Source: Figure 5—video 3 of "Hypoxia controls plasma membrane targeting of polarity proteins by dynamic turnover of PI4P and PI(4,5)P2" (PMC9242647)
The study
The authors image lipid sensors and a polarity protein in living Drosophila ovarian follicle epithelium, dissected and kept in a gas-flushed chamber, while oxygen is lowered (0.5% O2) and then returned to normal air. They knock down genes linked to phosphoinositide synthesis.

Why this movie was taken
Rbo is the fly homologue of EFR3, a protein needed in other systems to place the lipid kinase PI4KIIIα at the plasma membrane. The epithelium is mosaic: rbo-RNAi cells carry RFP (magenta, nuclear), and unmarked neighbours serve as wild-type controls. All cells express PLC-PH::GFP (green), a sensor that binds PI(4,5)P2. Left panel: magenta and green merged; right panel: green alone. The printed clock runs from 00:00:00 to 01:13:20 (read as hr:min:sec). Its colour differs between the first and last frames, perhaps marking the gas switch, but this is not stated. No scale bar is visible in the frames supplied.

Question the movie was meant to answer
How does the PI(4,5)P2 sensor's distribution behave over time during hypoxia and reoxygenation, and does it differ between rbo-RNAi and wild-type cells?

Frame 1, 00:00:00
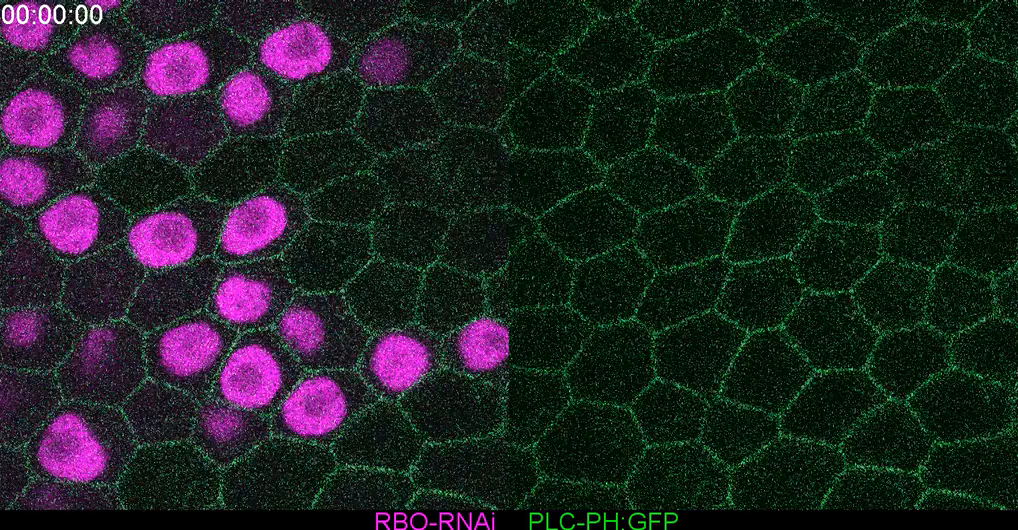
The follicle epithelium is a single cell layer that wraps the fly's germline, and its cells hold PI(4,5)P2 in the inner leaflet of their plasma membranes. Lipid kinases make it in two steps: PI4KIIIα phosphorylates PI to PI4P, then a PIP5 kinase converts that to PI(4,5)P2, while phosphatases and phospholipase C remove it. Both synthetic steps use ATP, so low oxygen could tip the balance toward loss. The lipid's negative charge also helps hold polybasic proteins, including some polarity proteins, at the membrane. Rbo/EFR3 anchors PI4KIIIα there in other systems, so knocking it down tests whether local PI4P supply sets how well PI(4,5)P2 survives hypoxia and recovers.

At the start, the cells maintain membrane PI(4,5)P2: PLC-PH::GFP outlines nearly every cell, with little signal in the cytoplasm. Cells with RFP-marked nuclei, hence rbo-RNAi, have outlines broadly like those of their unmarked neighbours, so any residual Rbo, or other PI4P sources, probably suffice at rest. A modest deficit could hide in the noise, and each border combines two apposed membranes, so borders between two knockdown cells are the cleanest test. Fainter nuclei probably lie partly out of the focal plane, making some genotypes uncertain.

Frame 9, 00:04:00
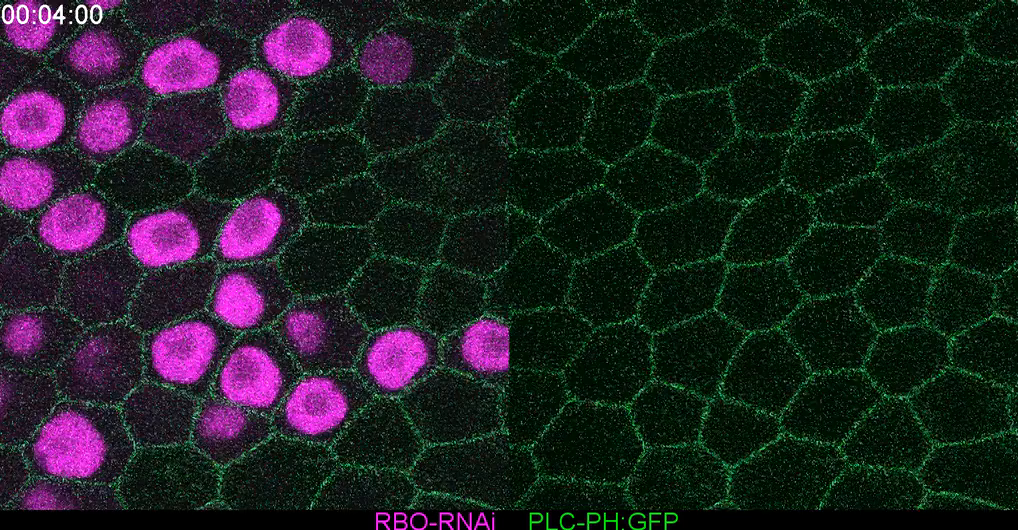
The epithelium holds its PI(4,5)P2 steady over these four minutes: PLC-PH::GFP still outlines rbo-RNAi and unmarked cells alike, and the sensor does not build up in the cytoplasm. Synthesis and removal therefore still appear roughly balanced. If oxygen has already begun to fall, which the frames do not tell us, cellular ATP has probably not yet dropped enough to starve the lipid kinases. Borders between two RFP-marked cells persist too, so knockdown alone causes no obvious loss on this timescale.

One rbo-RNAi nucleus becomes steadily clearer while others shift slightly, most likely because the nuclei or tissue move relative to the focal plane rather than because RFP expression changes. Some cells without a bright nucleus have a faint RFP haze that certain neighbours lack. They are probably knockdown cells with nuclei outside the plane, so the haze-free cells are the safer wild-type controls.

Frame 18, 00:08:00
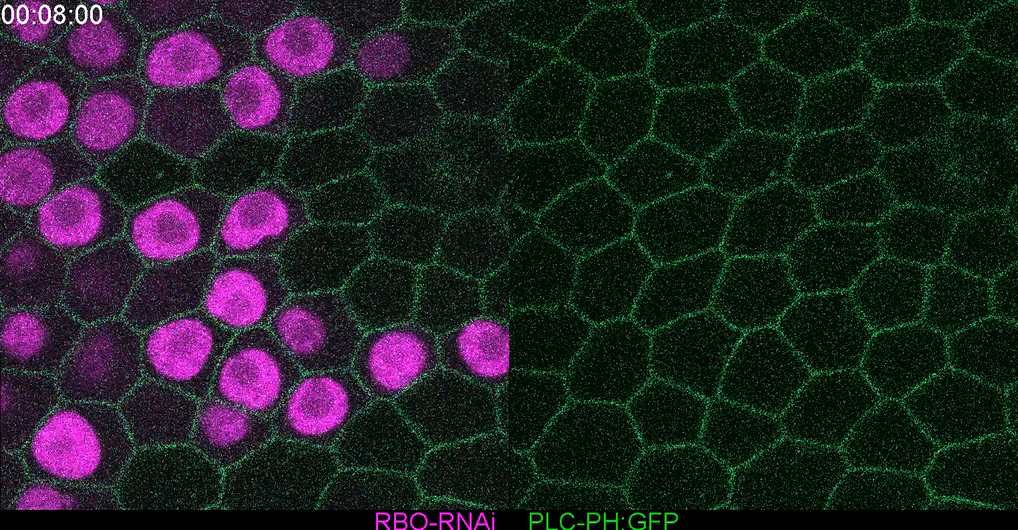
The epithelium still keeps PI(4,5)P2 at its plasma membranes at eight minutes, with no difference between genotypes. PLC-PH::GFP outlines haze-free controls and borders between rbo-RNAi cells alike. Cell interiors look slightly brighter in the latest frame, but the outlines brighten with them and stand out no less, so this is flicker in overall brightness rather than sensor leaving the membrane. Synthesis and removal of the lipid therefore still appear balanced.

The first change is in the RFP. Since about six minutes the knockdown nuclei in the upper tissue have dimmed by roughly a tenth to a seventh, while the cytoplasm around them has gained about a quarter; control cells stay dark and a nucleus low in the clone keeps its full brightness. Dimming with cytoplasmic gain means that RFP is starting to leave those nuclei, which movement out of focus would not produce. Nuclear import is probably slowing as oxygen, and with it energy supply, falls, first in the upper cells. Weakening expression would be far slower and would not fill the cytoplasm.

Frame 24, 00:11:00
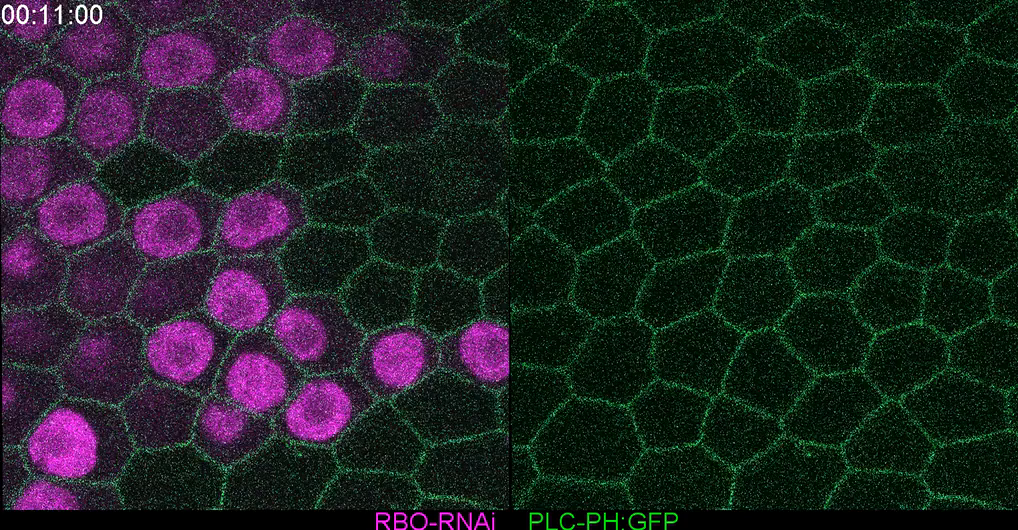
The follicle cells still hold PI(4,5)P2 at the plasma membrane at eleven minutes. PLC-PH::GFP outlines remain continuous around haze-free controls and between rbo-RNAi cells, and the diffuse sensor signal has not grown. Any deficit in lipid synthesis is still too small to see in either genotype.

The rbo-RNAi cells, meanwhile, are steadily losing RFP from their nuclei to their cytoplasm. In the upper tissue the nuclei are down to little more than half their earlier brightness and the cytoplasm has risen by well over half, whereas the nucleus low in the clone has lost less than a tenth. Neighbouring control cells stay dark, so the protein remains inside the cells that make it. Nuclear import depends on RanGTP, and energy depletion slows it in other cells, so falling ATP could release RFP before PI(4,5)P2 visibly drops. Bleaching alone would not raise the cytoplasm, and focal drift would not do so in a regular order across the tissue; the order probably reflects uneven oxygen supply.

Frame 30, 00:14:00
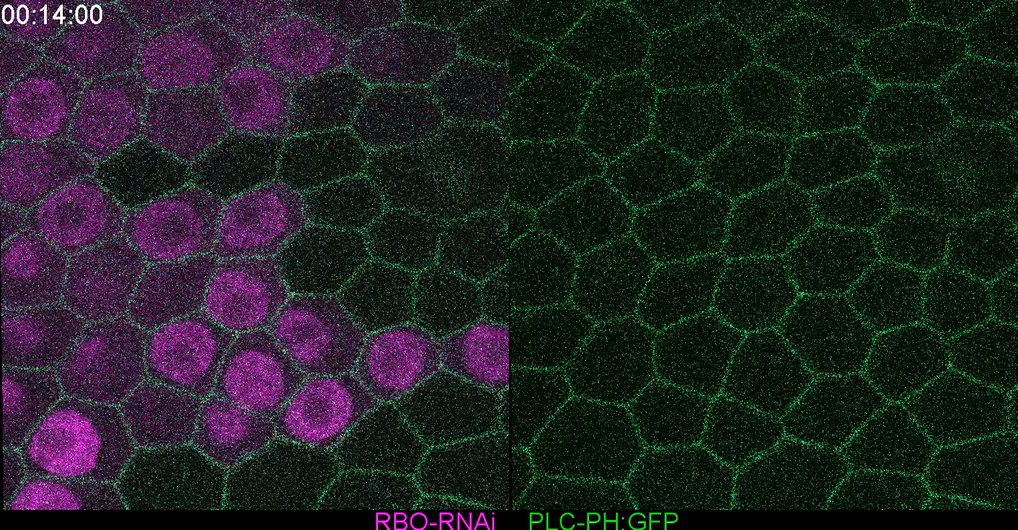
The rbo-RNAi cells are losing the nuclear confinement of their RFP: nuclei dim minute by minute while the cytoplasm around them brightens, so the nucleus-to-cytoplasm contrast falls. Haze-free control neighbours stay dark. Slowed RanGTP-driven import with continued outward leak is the likely mechanism, probably as ATP falls. The upper nuclei reach half loss at about 10 to 11 minutes and the middle ones at about 12 to 13, while the lowest are only now approaching it, perhaps reflecting uneven oxygen supply or differences in energy reserve.

PI(4,5)P2 is still at the plasma membrane in both genotypes, but a small knockdown-specific decline has begun. PLC-PH::GFP outlines between rbo-RNAi cells now stand out about a tenth less than in the first ten minutes, whereas those between controls have not weakened. The difference is near the noise for any single border and shows only across many. It suggests that resynthesis is starting to fall behind removal where Rbo is reduced. Unmarked cells cannot report whether RFP leakage depends on the knockdown.

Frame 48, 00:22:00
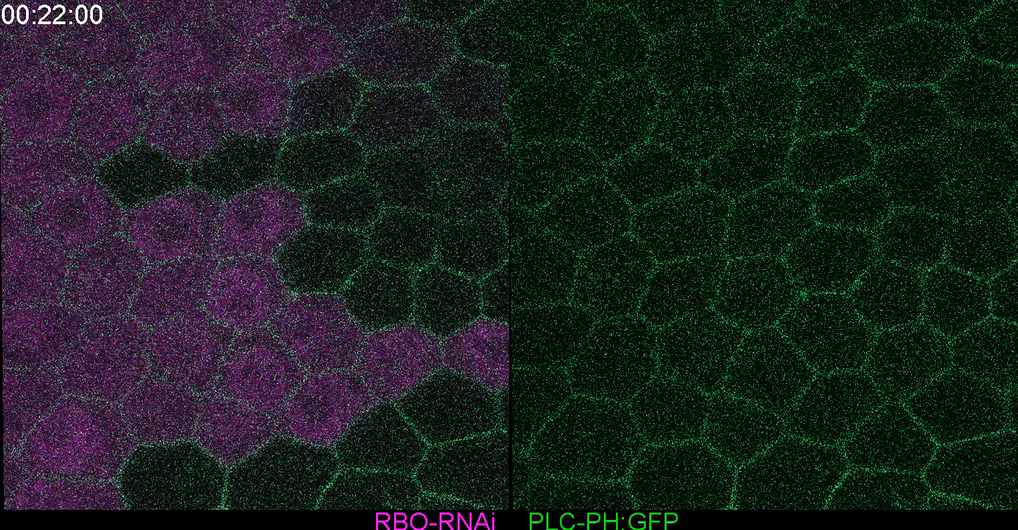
The rbo-RNAi cells are losing plasma-membrane PI(4,5)P2 well ahead of their control neighbours. Their PLC-PH::GFP outlines have faded steadily since about 14 minutes and now stand out about half as much as at the start, while diffuse sensor signal rises inside the same cells. They are thin and grainy but still continuous. Borders between controls only began to fade at about 18 minutes and keep nearly four fifths of their contrast, around darker interiors. Poorly anchored PI4KIIIα probably leaves a smaller PI4P supply, so resynthesis falls behind removal earlier as ATP drops. The upper knockdown cells fade slightly sooner than the lower ones, but upper controls do not, so regional stress does not explain the difference between genotypes. InsP3 competition for the sensor remains possible.

RFP nearly equalises between nucleus and cytoplasm, supporting failed nuclear retention. It fills knockdown cells but stays out of adjacent controls, so the cells have not lysed. The filling also supports counting the earlier hazy cells without visible nuclei as knockdown.

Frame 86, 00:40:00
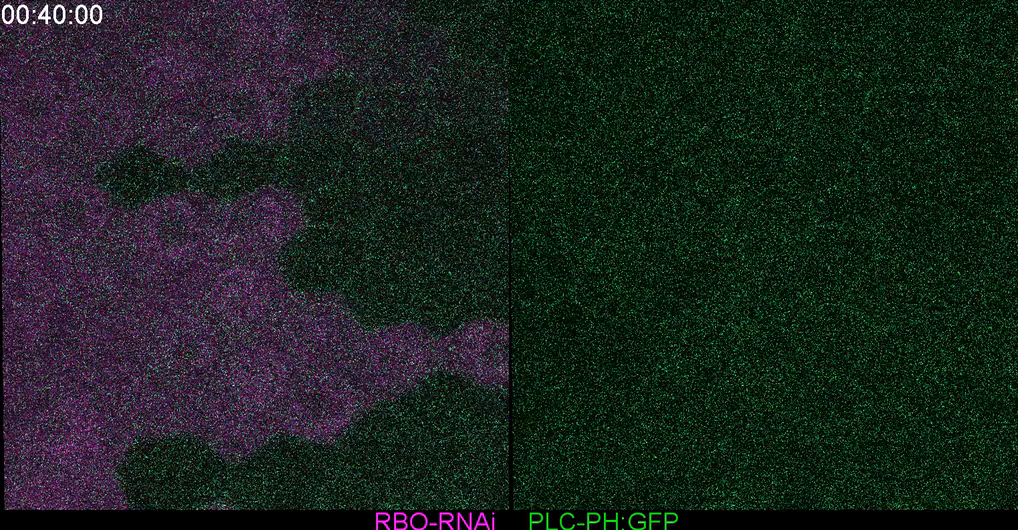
Plasma-membrane PI(4,5)P2 has now fallen almost to the limit of what the sensor can resolve in both genotypes. PLC-PH::GFP outlines between rbo-RNAi cells fell to half their starting contrast at about 22 minutes and those between controls at about 29. Thin knockdown borders can be followed to about 34 to 36 minutes; control borders fade more slowly and by 40 survive as a faint trace, clearest in the upper controls. Control interiors brighten as their borders vanish, so the sensor is leaving the membrane rather than simply bleaching. Wild-type cells therefore also fail to sustain the lipid. Losing Rbo advances the collapse by about seven minutes, probably because a smaller PI4P supply runs out sooner as ATP falls.

RFP still stops at much the same clone edges, so the knockdown cells remain in focus, in place and apparently sealed, arguing against focus loss or lysis. It shows little sign of returning to nuclei, and a few cells have darker centres, perhaps nucleoli. Whether the loss is reversible awaits recovery of the outlines.

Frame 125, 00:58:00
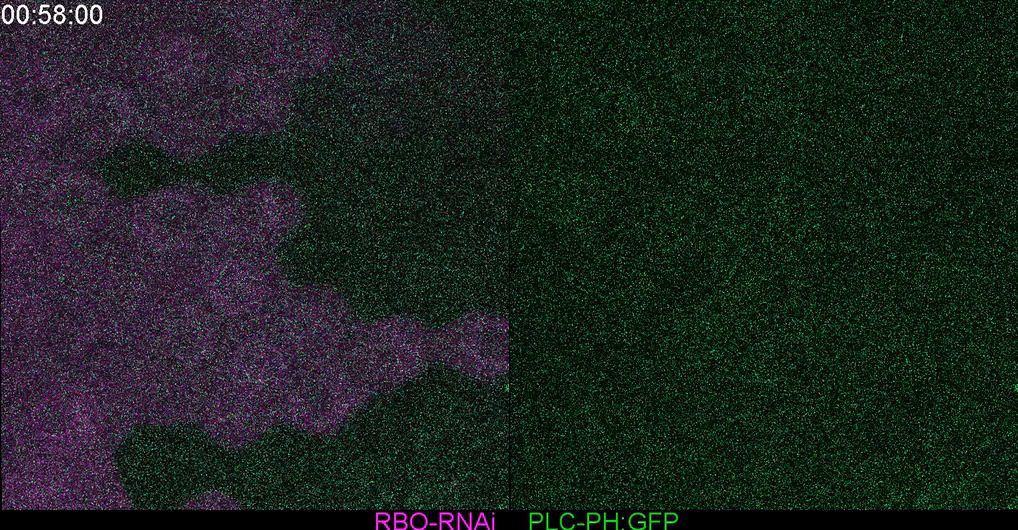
The epithelium settles into a collapsed state. The last faint PLC-PH::GFP traces around control cells disappear by about 45 to 50 minutes, and the sensor is then an even haze in rbo-RNAi and control cells, with no outline returning between any pair. PI(4,5)P2 synthesis has not visibly recovered in either genotype. That would fit ATP remaining too low for the lipid kinases, and suggests that oxygen either has not been restored or has not yet taken effect. Such prolonged sensor release makes a brief InsP3 pulse an unlikely sole cause, though sustained InsP3 elevation is still possible. With both genotypes below the sensor's limit, this period cannot show whether Rbo affects how much lipid is left.

The knockdown cells keep RFP inside the same scalloped clone edges, apart from a slight tissue shift, so they still appear sealed. RFP has not clearly re-concentrated in nuclei either; faint discs and darker centres come and go within the noise. Nuclear retention therefore also remains impaired.

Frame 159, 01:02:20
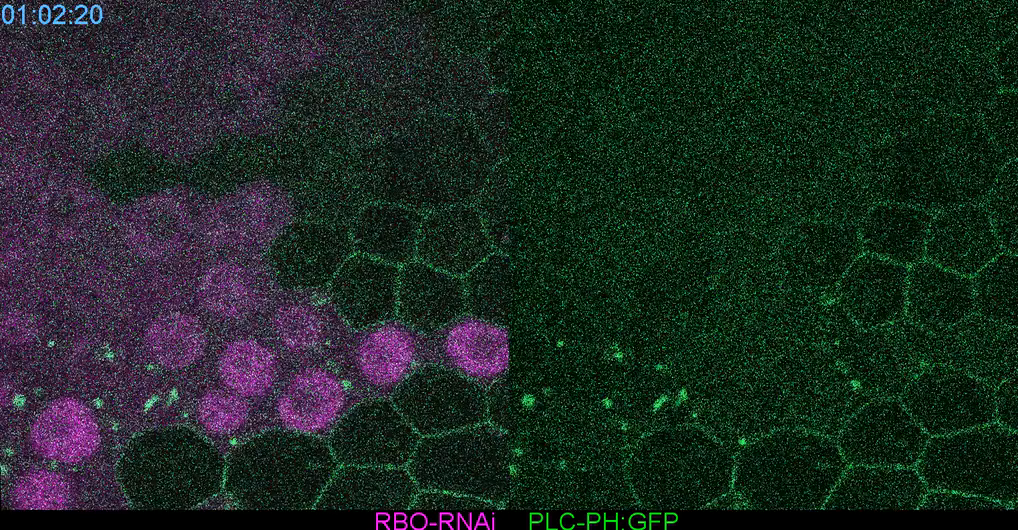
The epithelium is re-energising, and the genotypes now diverge sharply. The clock changes colour at 01:00:00, probably marking air return. Control cells then rebuild plasma-membrane PI(4,5)P2: PLC-PH::GFP outlines reappear in the lower controls from about 01:00:40, are well formed by 01:01:10, and reach the controls above the clone's narrow arm by about 01:01:40, as interiors darken. The collapse was therefore reversible. Recovery spreads upward, so the upper knockdown cells, which lost nuclear RFP first, are the last to respond, probably because of uneven oxygen supply. The lowest controls beside the clone also round up and bulge toward it.

Lower knockdown cells re-concentrate RFP in their nuclei, from about 01:01:10 to 01:02, so nuclear import, and presumably ATP, has returned there. Yet borders between these cells remain unresolved, and PLC-PH::GFP instead collects in bright puncta from about 01:01:40. Energy shortage alone therefore does not explain the missing outlines; reduced PI4KIIIα anchoring probably limits PI4P resupply. The puncta may be internal membranes or local plasma-membrane patches carrying PI(4,5)P2. Outlines at clone edges can come from the control side alone.

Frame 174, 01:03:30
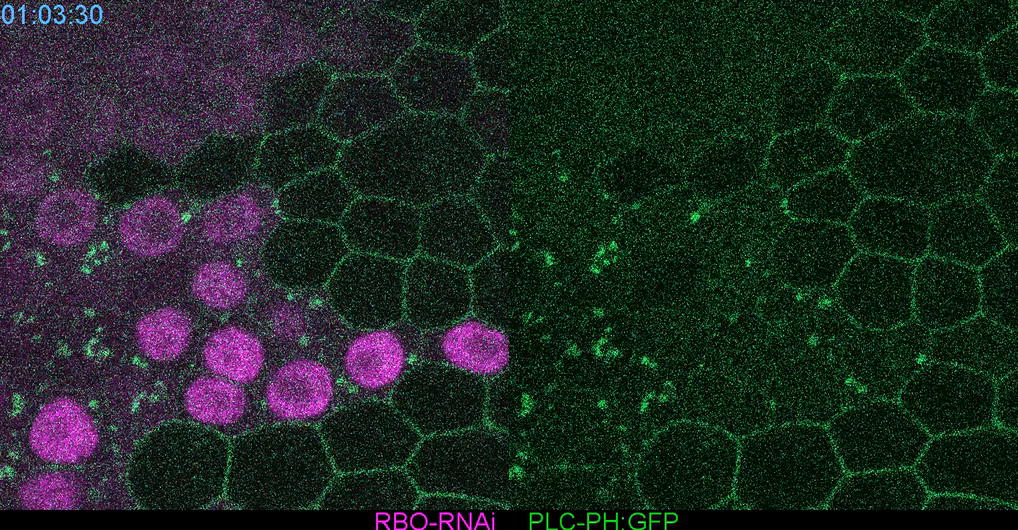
The recovery keeps spreading up through the epithelium, and the genotype difference travels with it. Controls in the upper right rebuild plasma-membrane PI(4,5)P2 within about a minute: PLC-PH::GFP outlines go from nearly absent to a continuous network as the interiors darken. At the same level, rbo-RNAi cells re-concentrate RFP in their nuclei, but PLC-PH::GFP gathers in puncta that appear from about 01:02:50, with no clear borders between these cells. Lower knockdown cells, recovering for longer, also still lack clear borders.

Because puncta follow nuclear recovery region by region and are absent from haze-free control interiors, they look like part of the knockdown recovery rather than debris. Kinases on internal membranes may supply PI4P there while plasma-membrane PI4KIIIα is limiting, though this is a guess. The outlines these cells had at rest suggest a slower refill rather than a permanent inability.

The thin row of controls between knockdown cells darkens inside but has only faint outlines, and the uppermost knockdown cells remain hazy, so both lag.

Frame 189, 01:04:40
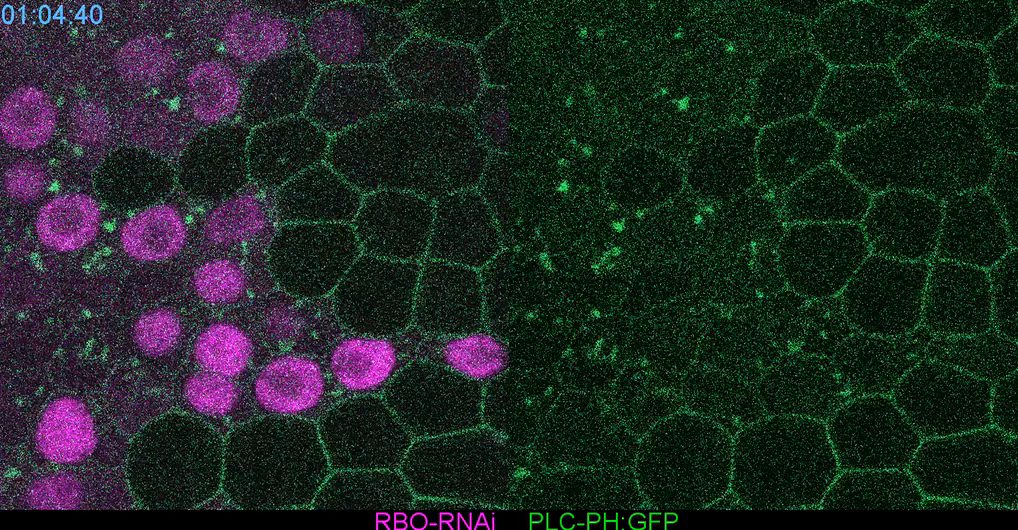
Re-energising now reaches the uppermost rbo-RNAi cells, which repeat the sequence seen lower down. RFP gathers from an even haze into distinct nuclei, faintly at 01:03:40 and clearly by 01:04:30, so nuclear import is restarting there. PLC-PH::GFP puncta appear among these cells from about 01:03:50, without borders. The repeat strengthens the link between puncta and knockdown recovery, and makes delayed reoxygenation a poor explanation for the missing borders.

The lower knockdown cells, which recovered first, have begun to refill their plasma membranes with PI(4,5)P2. Thin PLC-PH::GFP outlines emerge between them from about 01:03:40 and by 01:04:40 reach about half their later strength, still only about a third as strong as control borders. Their puncta become fewer at the same time, so these look like a passing stage.

The genotypes also change shape in opposite directions. Control cells, now with continuous outlines, have spread to about 15 to 20% more area than before hypoxia and press into the clone, while knockdown cells in view have shrunk by a similar fraction. A uniform focal shift would not sort by genotype; unequal return of cortical tension or cell volume could.

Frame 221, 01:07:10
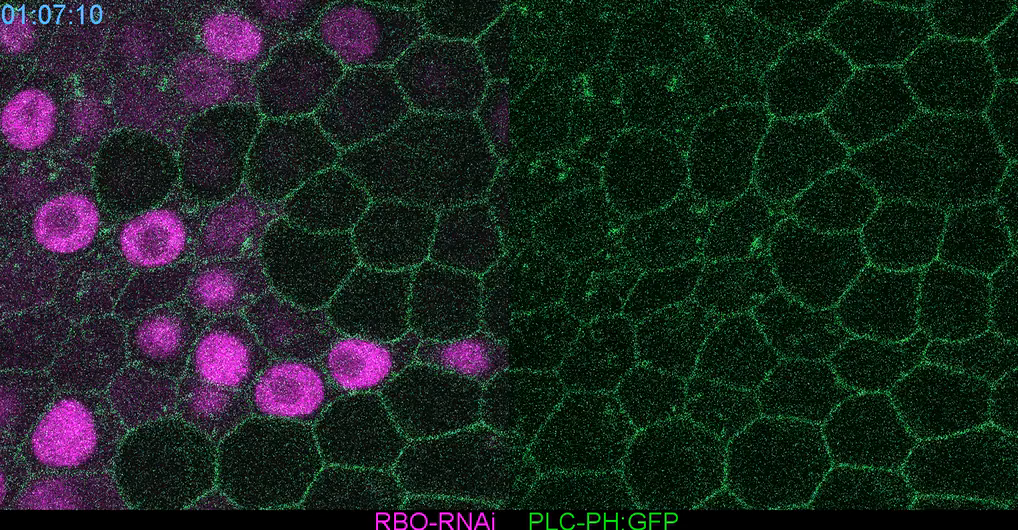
The rbo-RNAi cells are now rebuilding plasma-membrane PI(4,5)P2 across most of the clone, a few minutes after the controls. PLC-PH::GFP outlines in the lower and middle clone strengthen to a continuous network by about 01:06, and the interiors darken. Lower controls were half recovered at about 01:01:00 and the neighbouring knockdown borders at about 01:04:40, a lag of roughly three to four minutes. Loss of Rbo therefore delays resynthesis rather than preventing it; residual Rbo or less efficient PI4P routes probably suffice eventually. Puncta shrink and vanish where outlines return, while the later-recovering upper-left cells keep some and only now form faint borders. This supports a transient stage, though no punctum can be traced to the membrane.

Controls keep expanding, to about a quarter more area than before hypoxia, and those in the thin row become nearly circular. Knockdown cells are squeezed to about four fifths of their area, with slack or concave borders. Controls may have regained volume or cortical tension ahead of their neighbours.

Several control cells gain faint nuclear RFP discs. Focus or traces shared through follicle-cell ring canals could explain these, so faint RFP alone need not mean knockdown.

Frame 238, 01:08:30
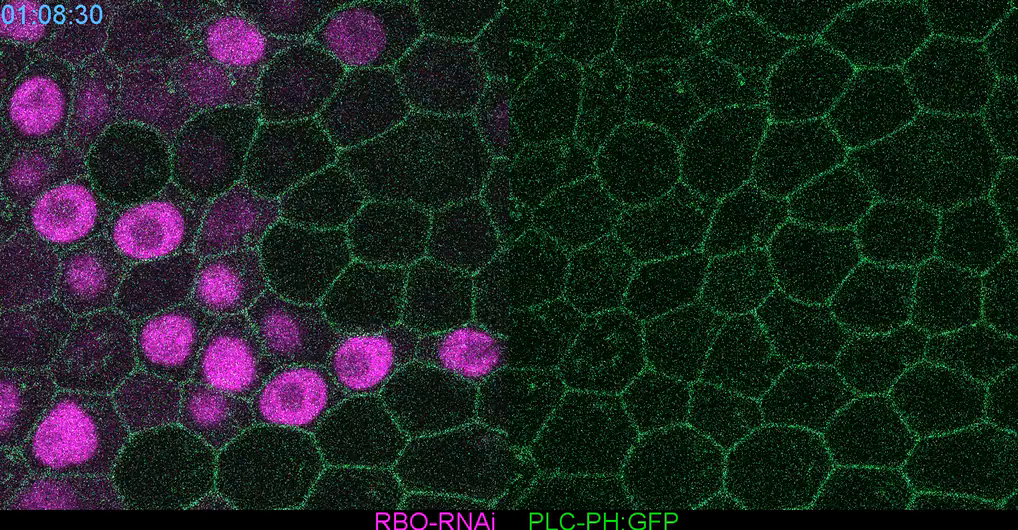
The last of the rbo-RNAi cells are now refilling their plasma membranes with PI(4,5)P2. In the upper-left clone, PLC-PH::GFP borders reach about half their later strength at 01:07:00 and form a mostly continuous network by about 01:08:00, as most puncta dwindle. The neighbouring upper controls were half recovered at about 01:03:10, so the lag is again roughly three to four minutes. Its repetition in a region that reoxygenated later argues for a slower refill caused by losing Rbo, rather than uneven oxygen supply. Lower and middle knockdown borders also become more complete; overall, knockdown borders have reached about three quarters of the strength of those between controls, so their PI(4,5)P2 has probably not fully caught up.

As knockdown membranes refill, the shape difference starts to reverse: control cells shrink back from their greatest spread and knockdown cells begin to widen. Several knockdown nuclei emerge or enlarge, including one at the tip of the clone's narrow arm, although nuclear import had already been restored. Cells changing shape probably carry nuclei through the focal plane, which could hide some puncta but would not readily explain their loss alongside border recovery across the clone.

